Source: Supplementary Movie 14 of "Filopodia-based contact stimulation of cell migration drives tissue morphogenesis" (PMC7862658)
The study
The authors culture developing Drosophila pupal testes outside the animal and film nascent muscle cells (myotubes), which normally move as a group from the base of the testis towards its tip, beneath an outer layer of pigment cells. They use genetic, drug and laser perturbations to ask what controls this movement.

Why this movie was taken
It belongs to the laser ablation experiments. Neighbouring cells were destroyed to isolate a single myotube on a testis taken 33 h after puparium formation. htl-Gal4 drives UAS-LifeAct-EGFP, which labels actin filaments (shown in white) in both myotubes and pigment cells. A yellow asterisk marks the isolated cell, which is already labelled in the first frame. Single panel, spinning disc microscopy; the printed clock runs from 0 to 420 min over 85 frames, about 5 min apart. Scale bar 100 µm.

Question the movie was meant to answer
How does a myotube behave, in shape, protrusions and movement, when its neighbours have been removed, and how does this compare with the other myotubes on the same testis over time?

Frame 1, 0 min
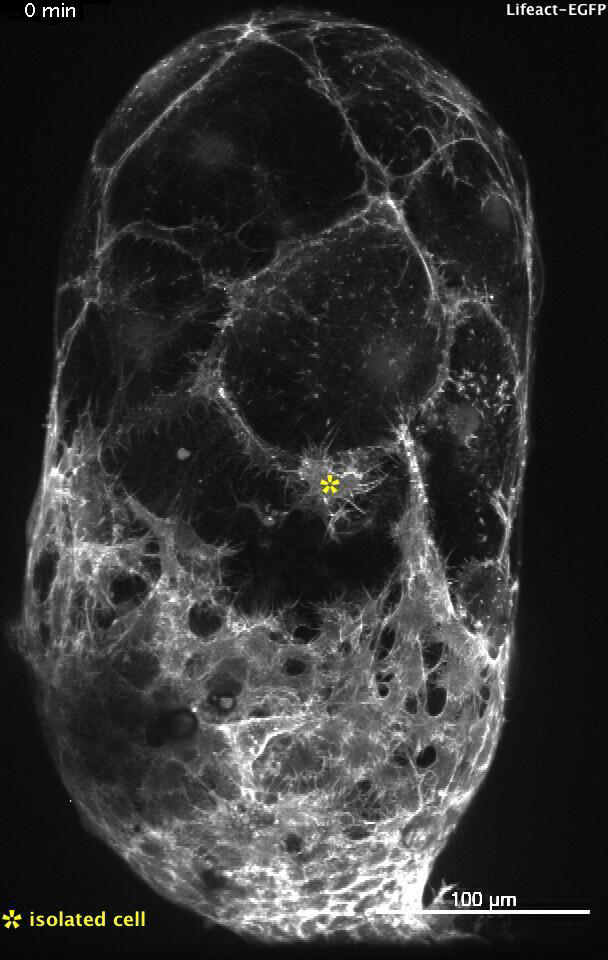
The testis is being wrapped by its future muscle. Nascent myotubes, which are known to enter at the base, crawl as a loose sheet toward the tip in the narrow space between the germline-filled interior and the large, flat pigment cells. LifeAct marks F-actin in both cell types: it outlines the pigment cells as big polygons over the apical half, and it fills the myotubes, which crowd the base and thin out toward their front. The sheet has no continuous junctional seal. Its cells touch through many fine, filopodia-like protrusions and leave rounded gaps between them, and at the front they extend similar spikes into free space. The front is uneven: a broad mass of myotubes leads on one flank, a narrow stream runs forward on the other, and the middle lags, at least partly because cells there were destroyed.

Collective movement could depend on each cell sensing which side is free and which side touches a neighbour. Ablation tests this by removing those contacts. The marked myotube now sits between the two flanks, ahead of the middle of the sheet, near a pigment cell border, with a largely cell-free strip behind it that was probably cleared by the laser. It is compact and bristles with actin-rich protrusions on several sides, with no obvious single leading edge. One frame cannot show whether it is moving, and some actin around it may belong to the pigment cell border.

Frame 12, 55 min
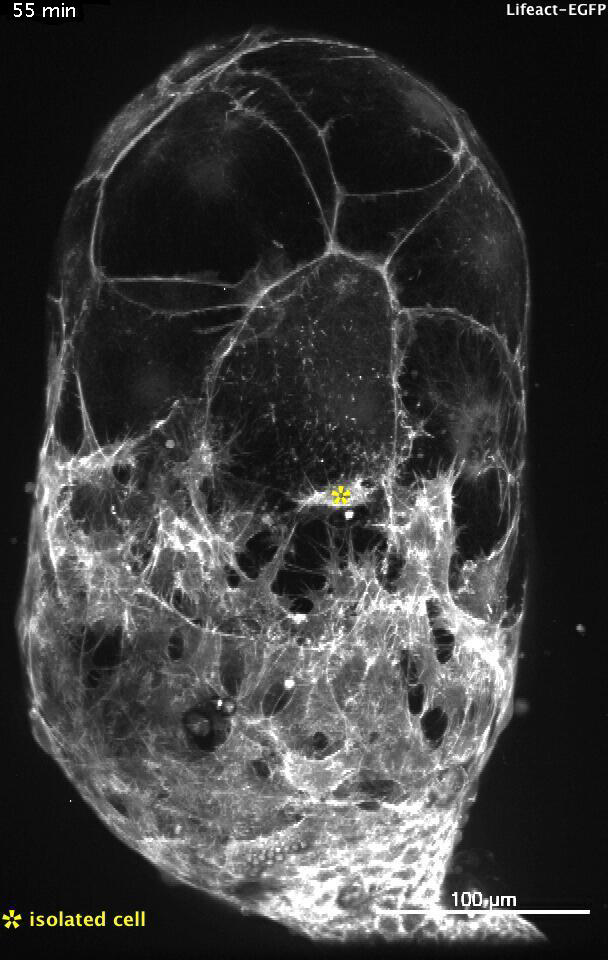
The sheet is moving forward and closing the cleared strip, while the isolated myotube keeps working its actin without getting anywhere. The myotubes behind the gap push spiky fronts into it, and the cells on both sides crowd inward. Filopodia from the marked cell and from these fronts overlap in the gap by about 35 min, and by about 45–50 min thin strands from two or three myotubes touch its rear. Complete isolation has therefore lasted well under an hour. The flank stream broadens as its front advances roughly 25 µm. This fits cells moving toward their free edges while staying attached to neighbours, though the frames do not show what steers them.

The isolated cell remains within about a cell width of its starting place. It reaches out on several sides, including a long spike toward the tip side at 30–35 min and others back into the gap, then narrows into a bright, crosswise strip with fewer spikes. Without broad contact on one side it probably lacks a cue for a stable front, but laser damage could also explain its contraction.

The pigment cell border beside it fades while the myotube persists, so that border is not the source of its signal. Pigment cells are remodelling too: remaining borders grow straighter and smoother, and the junction ahead shifts about 20 µm toward the base, in line with the known baseward migration of pigment cells onto the seminal vesicle (PMC5769643).

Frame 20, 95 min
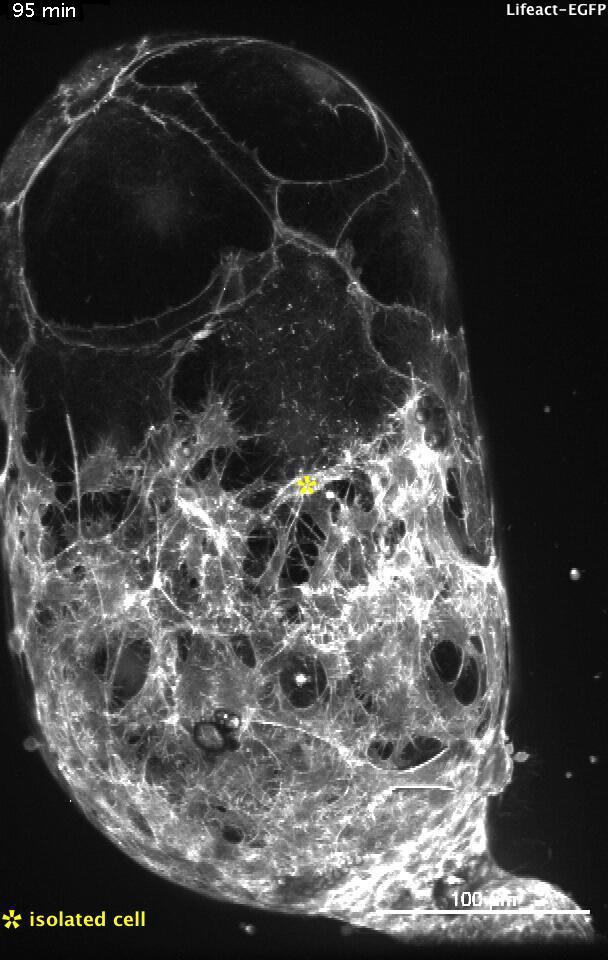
The marked myotube is losing its isolation because the sheet is coming to it, not because it travels to the sheet. Myotubes behind it narrow the cleared area into slits crossed by long, straight actin strands, several of which converge on the marked cell by 95 min. On the flank, the stream pushes roughly 30 µm further toward the tip and spreads sideways to meet it. The marked cell hardly advances once the drift of the whole testis is discounted. It thins into an oblique band that merges with neighbouring actin, so its own outline is now uncertain. Renewed contact probably pulls or aligns it, but the frames cannot separate pulling from active spreading.

Farther back, several rounded gaps enlarge, some edged by smooth actin cables. The sheet is probably being stretched as its front advances, with contractile edges holding it together.

Ahead, pigment cell borders bend and partly fade near the front, so the surface around the myotubes is changing too.

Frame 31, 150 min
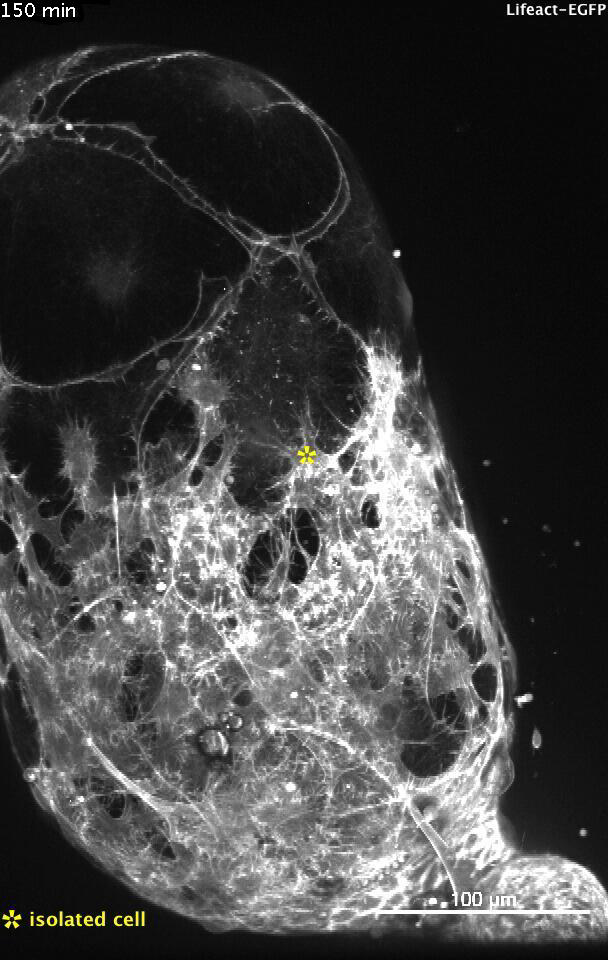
The marked myotube, now tied back into the sheet, begins to advance with it. Allowing for the drift of the testis, it moves roughly 15–20 µm toward the tip, about as far as the flank front, while actin strands still link it to cells behind and a bright band links it to the flank. From about 130 min, spikes fan out from it mainly into free space. The strands reached it well before this, so touch alone did not set it moving at once. Broader contact behind and freedom ahead may now give it a direction, but neighbours may also be towing it, and its outline remains uncertain.

The cleared strip has not sealed as the earlier narrowing suggested: its slits round into two persistent openings, probably stretched as the front moves on. Farther back, a central gap fills while one near the flank enlarges, so the sheet keeps remodelling. On the opposite side, spiky cells reach ahead on long stalks.

Near the tip, a small pigment cell wedged between the tip cell and its neighbours narrows to a thin rim. Its border with the pigment cell over the myotubes shortens from about 30 to about 17 µm. The tip cell is probably spreading over the small cell, or the small cell is losing its exposed surface.

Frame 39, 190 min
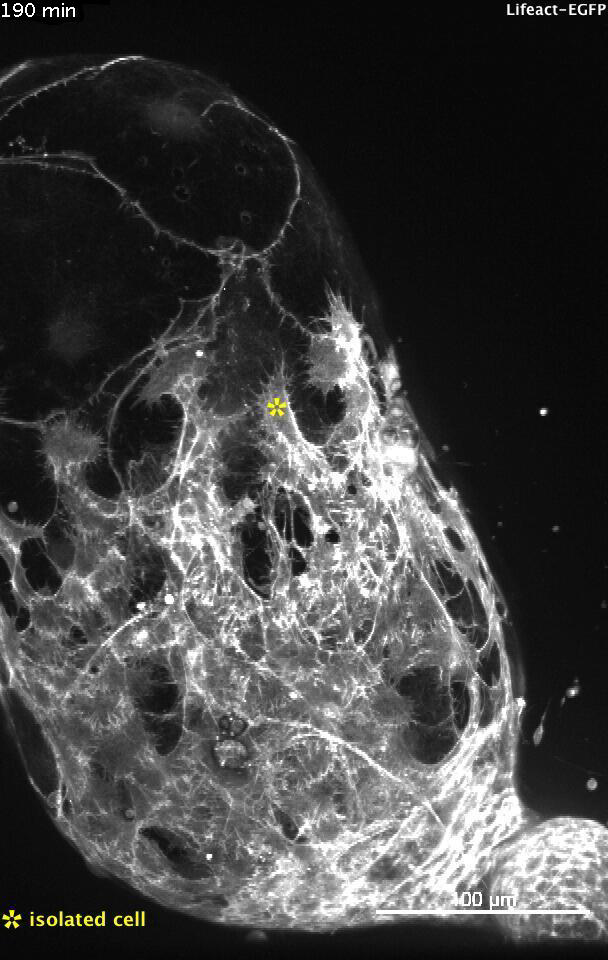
The marked myotube now behaves like one of the sheet's leading cells. Measured against the pigment cell junction ahead or against a landmark near the base, it advances roughly 25 µm, at least as far as the flank front. Its outline is clearer: the cell tapers toward the tip, with spikes fanned ahead and bright actin strands trailing into the sheet. Between it and a spiky flank cell, a rounded gap opens, edged by a smooth arc of actin, so sideways towing by the flank looks less likely. Protrusion at its free front, anchored to neighbours behind, fits better, but the frames do not measure force.

The two openings behind it persist and lengthen toward the tip, as expected if the advancing front stretches the sheet. Near the base, the large flank gap becomes a single oval, so the rear is not simply filling in. On the outer flank, just behind the front, a cell fills with vesicles from about 165 min, brightens and rounds up, so it is probably dying.

The small wedged pigment cell disappears from the surface: by about 165–170 min its outline merges with that of the tip cell, which now borders the neighbouring pigment cells directly.

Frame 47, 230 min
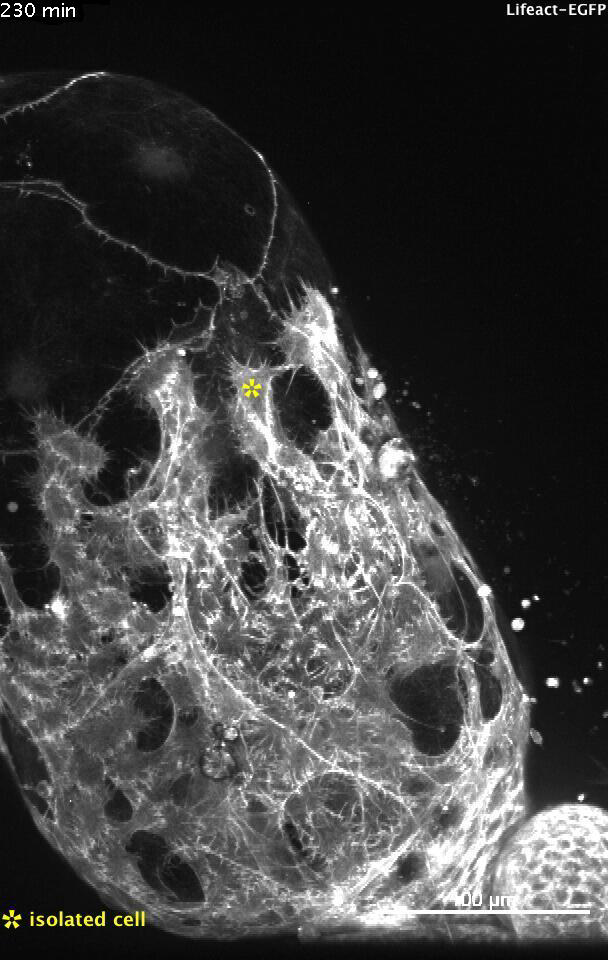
The marked myotube keeps advancing as a leading cell, now at the head of its own narrow column. It moves roughly 10–15 µm toward the tip, slightly farther than the flank front; the gap to the pigment cell junction closes a little more because that junction itself shifts toward the base. Its tapered front broadens into a blunt, spiky edge while its body draws out into a stalk lined with bright actin. From about 220 min, fine protrusions bridge it to the flank cell, enclosing the widening gap between them. This bridge forms only after most of its advance, so sideways towing by the flank front looks still less likely, although pushing from behind remains possible.

Behind it, the openings no longer simply lengthen: spiky myotubes spread into the one farther from the flank and reduce it, while thin strands still span the other. Gaps between the leading columns widen, and some near the base enlarge too. Probably the sheet is stretching faster than its cells can fill in, with filling and tearing occurring side by side. On the outer flank, the dying cell breaks into rounded bodies.

The two vertices of the pigment cell border ahead stay about 15 µm apart, so this border has stopped shortening.

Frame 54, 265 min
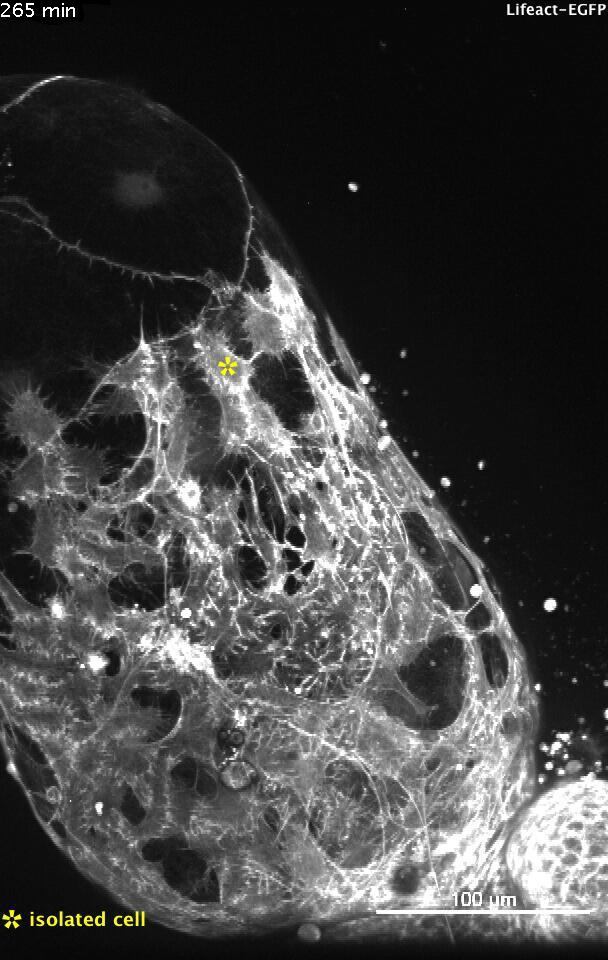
The front cells are joining up side by side while they advance. Measured against the pigment cell junction, the marked myotube moves roughly 15 µm toward the tip, close to the flank front, which now passes that junction. Its front broadens and keeps its spikes. The fine bridge to the flank becomes a continuous actin-rich edge, and a flank cell spreads toward it. The gap they enclose stays rounded and about the same size instead of widening further, so this rim probably carries tension, though nothing here tests it.

Tension is easier to infer farther back. A long, strap-shaped myotube, edged by actin cables, is stretched between the rear of the column away from the flank and the base. Between 250 and 255 min its tapered tip-side end lets go and springs back roughly 13 µm, leaving a thin strand and a new slit. The cell shortens into a bright band by 260 min and collapses into a jagged clump by 265 min, so it was probably under load, although a dying cell could also contract this way. Nearby, the column away from the flank thins into strands, and a bright, rounded body appears at its rear, perhaps a retracting or damaged cell.

The openings behind the marked cell persist, while a myotube extends into the large flank gap near the base, so local filling continues.

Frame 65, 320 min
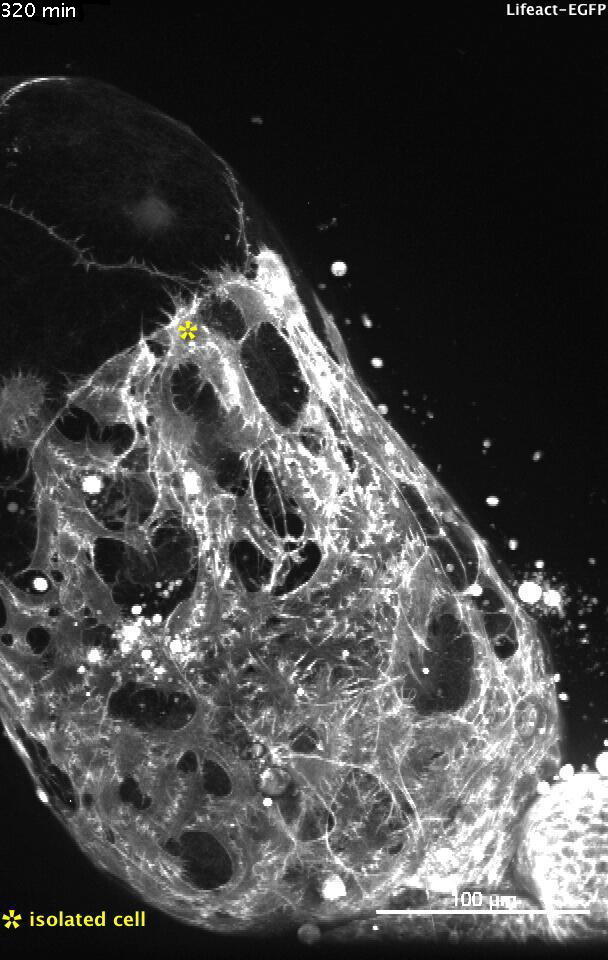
The marked myotube is becoming part of a continuous leading row. It closes roughly 15 µm on the pigment cell border ahead, shifting sideways away from the flank, and by about 290 min it joins the neighbouring column. By 320 min an actin-rich arch links that column, the marked cell and the flank cells, with spikes only on its free side. Contacts now seem to channel the cell sideways as well as forward, though tension along the arch could also pull it. The flank tip hardly advances.

By contrast, a spiky cell on the opposite side looks nearly detached, bristles all round and moves little, much as the marked cell did early on.

Behind the front, the collapsed clump breaks into rounded fragments, so the cell has probably died. Its loss opens the sheet: a single taut strand divides the two openings beside it, snaps at about 305 min, and leaves one hole roughly 50 µm across. Other central openings and the gap beside the flank also lengthen or enlarge, as expected under stretch. Near the base, the myotube that entered the flank gap withdraws by 290 min; that filling was temporary, although the gap narrows as it elongates.

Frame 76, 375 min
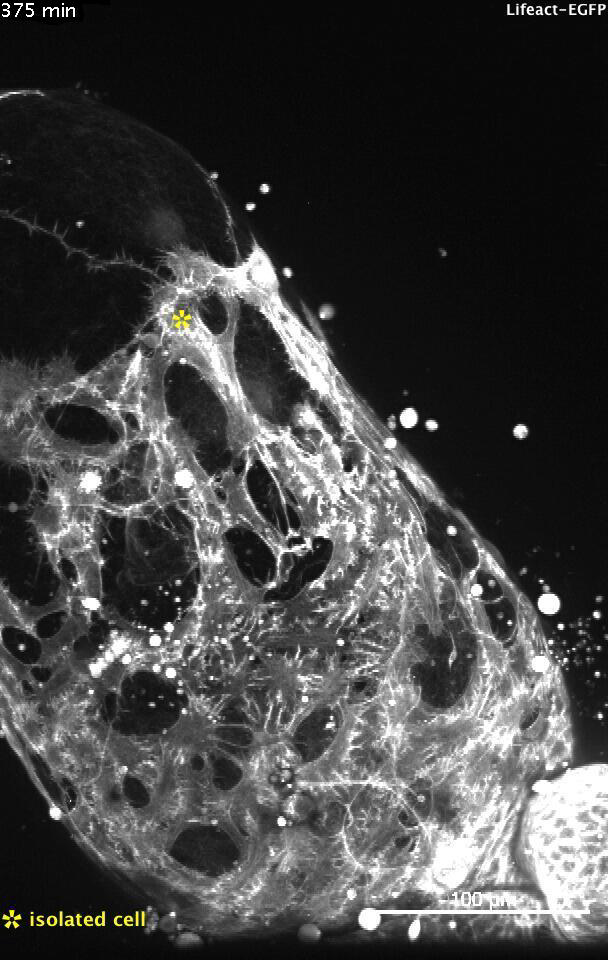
The leading row now works as one front, with the marked myotube built into it. The marked cell slows: it gains only about 5–15 µm, depending on the landmark used, and hardly any of the distance to the pigment cell border ahead. The spiky edge between it and the flank instead spreads as a broad lamella that reaches and overlaps the pigment cell junction that had lain ahead. The flank tip advances little, so the front is levelling out.

Behind the marked cell, a broad, spiky lamella withdraws between about 330 and 355 min. It leaves a smooth-edged oval opening beside a narrow, actin-rich column that ties the cell to the sheet. The column probably bears load as the front moves on, with contractile edges rounding the openings, but the frames do not measure tension.

On the opposite side, the bristling cell that looked nearly detached becomes part of a continuous spiky band by about 355 min. Like the marked cell, it regains neighbours, perhaps because they reach it.

Near the base, one central opening rounds up and another enlarges, so stretching still outpaces filling there.

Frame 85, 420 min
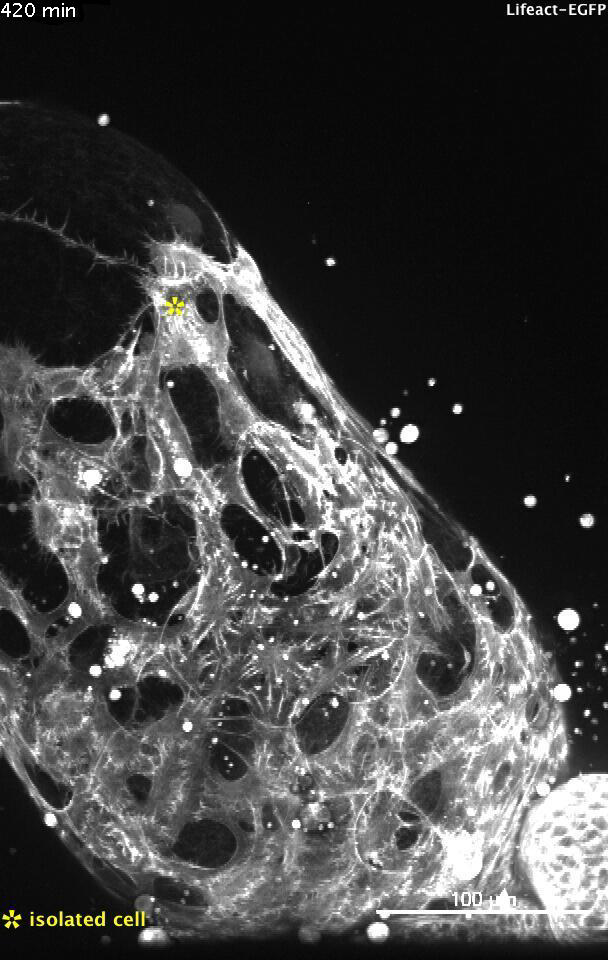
The marked myotube ends the movie as part of the leading row, still advancing slowly. It gains only about 5–10 µm, and testis drift makes that approximate. Actin-rich spikes still crowd its free front over the pigment cell junction, while a broad column anchors its rear. The flank tip shifts inward rather than toward the tip, and the small gap between the two shrinks, so the front is consolidating more than travelling.

Behind it, the large opening changes from oval to straighter-sided but persists. Its neighbour rounds out inside a smooth actin arch, suggesting edge tension. Nearer the base, cells encroach on the large flank gap, so stretching no longer clearly outpaces filling.

Overall, isolation coincided with many-sided protrusion and little travel. Thin strands touched the cell by about 45–50 min, but directed advance began only around 130 min, once the sheet had closed in behind it. That fits neighbours giving a myotube its direction, with a delay or a need for broader contact, but recovery from laser damage or towing could contribute, and one cell cannot separate them.

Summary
Nascent myotubes cover the testis as a loosely connected sheet, crawling from base to tip beneath the pigment cells. They touch through fine actin-rich protrusions and extend spikes into free space. At 0 min the marked myotube sits between two leading flanks, ahead of the middle of the sheet, compact and spiky on several sides, with a largely cell-free strip behind it. Until about 95 min it scarcely travels, while the sheet advances and touches it with thin strands from about 45 min. From about 130 min, with the sheet closed in behind it, it fans spikes mainly into free space and starts toward the tip. By 230 min it heads a narrow column; by 320 min an actin-rich arch joins it to the cells on either side. It then slows and at 420 min is part of the leading row. Meanwhile gaps open, round up and partly refill behind the front, so the sheet probably stretches as it advances. Some cells are lost: one on the outer flank swells and breaks up from about 165 min, and a strap-shaped myotube recoils and fragments after 250 min. Declining tissue health may therefore contribute to the slowing.

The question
The movie answers this partly. While isolated (0 to about 45 min), the myotube stays alive and protrusive, but on many sides, then narrows and makes little headway; the flank stream advances roughly 25 µm by 55 min. Thin contacts at 45–50 min do not set it moving at once. After fuller contact (about 95 min), its spikes become biased toward free space, and from 130 to 320 min it moves roughly as fast as the flank front, sometimes faster (compare 0, 95, 230 and 320 min). This fits contact giving direction. However, true isolation is brief, there is one cell and no pre-ablation frame, its outline is uncertain around 95 min, and the lag of more than an hour leaves room for laser recovery or towing. Distances also depend on the landmark, because the pigment cells themselves shift toward the base.

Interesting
Gaps behind the front often acquire smooth, actin-lined edges and persist (320, 420 min). Smooth-edged gaps also appear in another movie of the study that is labelled with no perturbation, so ablation is not needed for them. Contractile rims may hold a stretched sheet together. Recoil of a strap-shaped cell (250–265 min) and a strand that snaps (about 305 min) suggest tension, but cells were dying there. Cutting a rim and measuring recoil, with a myosin reporter, would test it.

Short, bright actin bundles accumulate in the sheet behind the front, some radiating in star-like groups (320, 420 min). In the same unperturbed movie, short bundles line the contacts between myotubes first, and long parallel crosswise bundles fill the sheet later. Here they could be interdigitating contacts, retraction fibres or early contractile structures. The bundles are clear; their identity is a guess. Mosaic membrane labelling with cadherin, integrin and myosin markers would distinguish these.

Pigment cells remodel ahead of the myotubes: borders straighten by 55 min, and a small pigment cell wedged beside the tip cell narrows until its outline disappears at about 165–170 min, before the myotubes arrive there. It may be overgrown by the tip cell or lose its exposed surface; pigment cells are also known to migrate toward the base (PMC5769643). I am unsure whether the myotubes influence this. Ablating the myotube front while tracking pigment cell borders would test it.

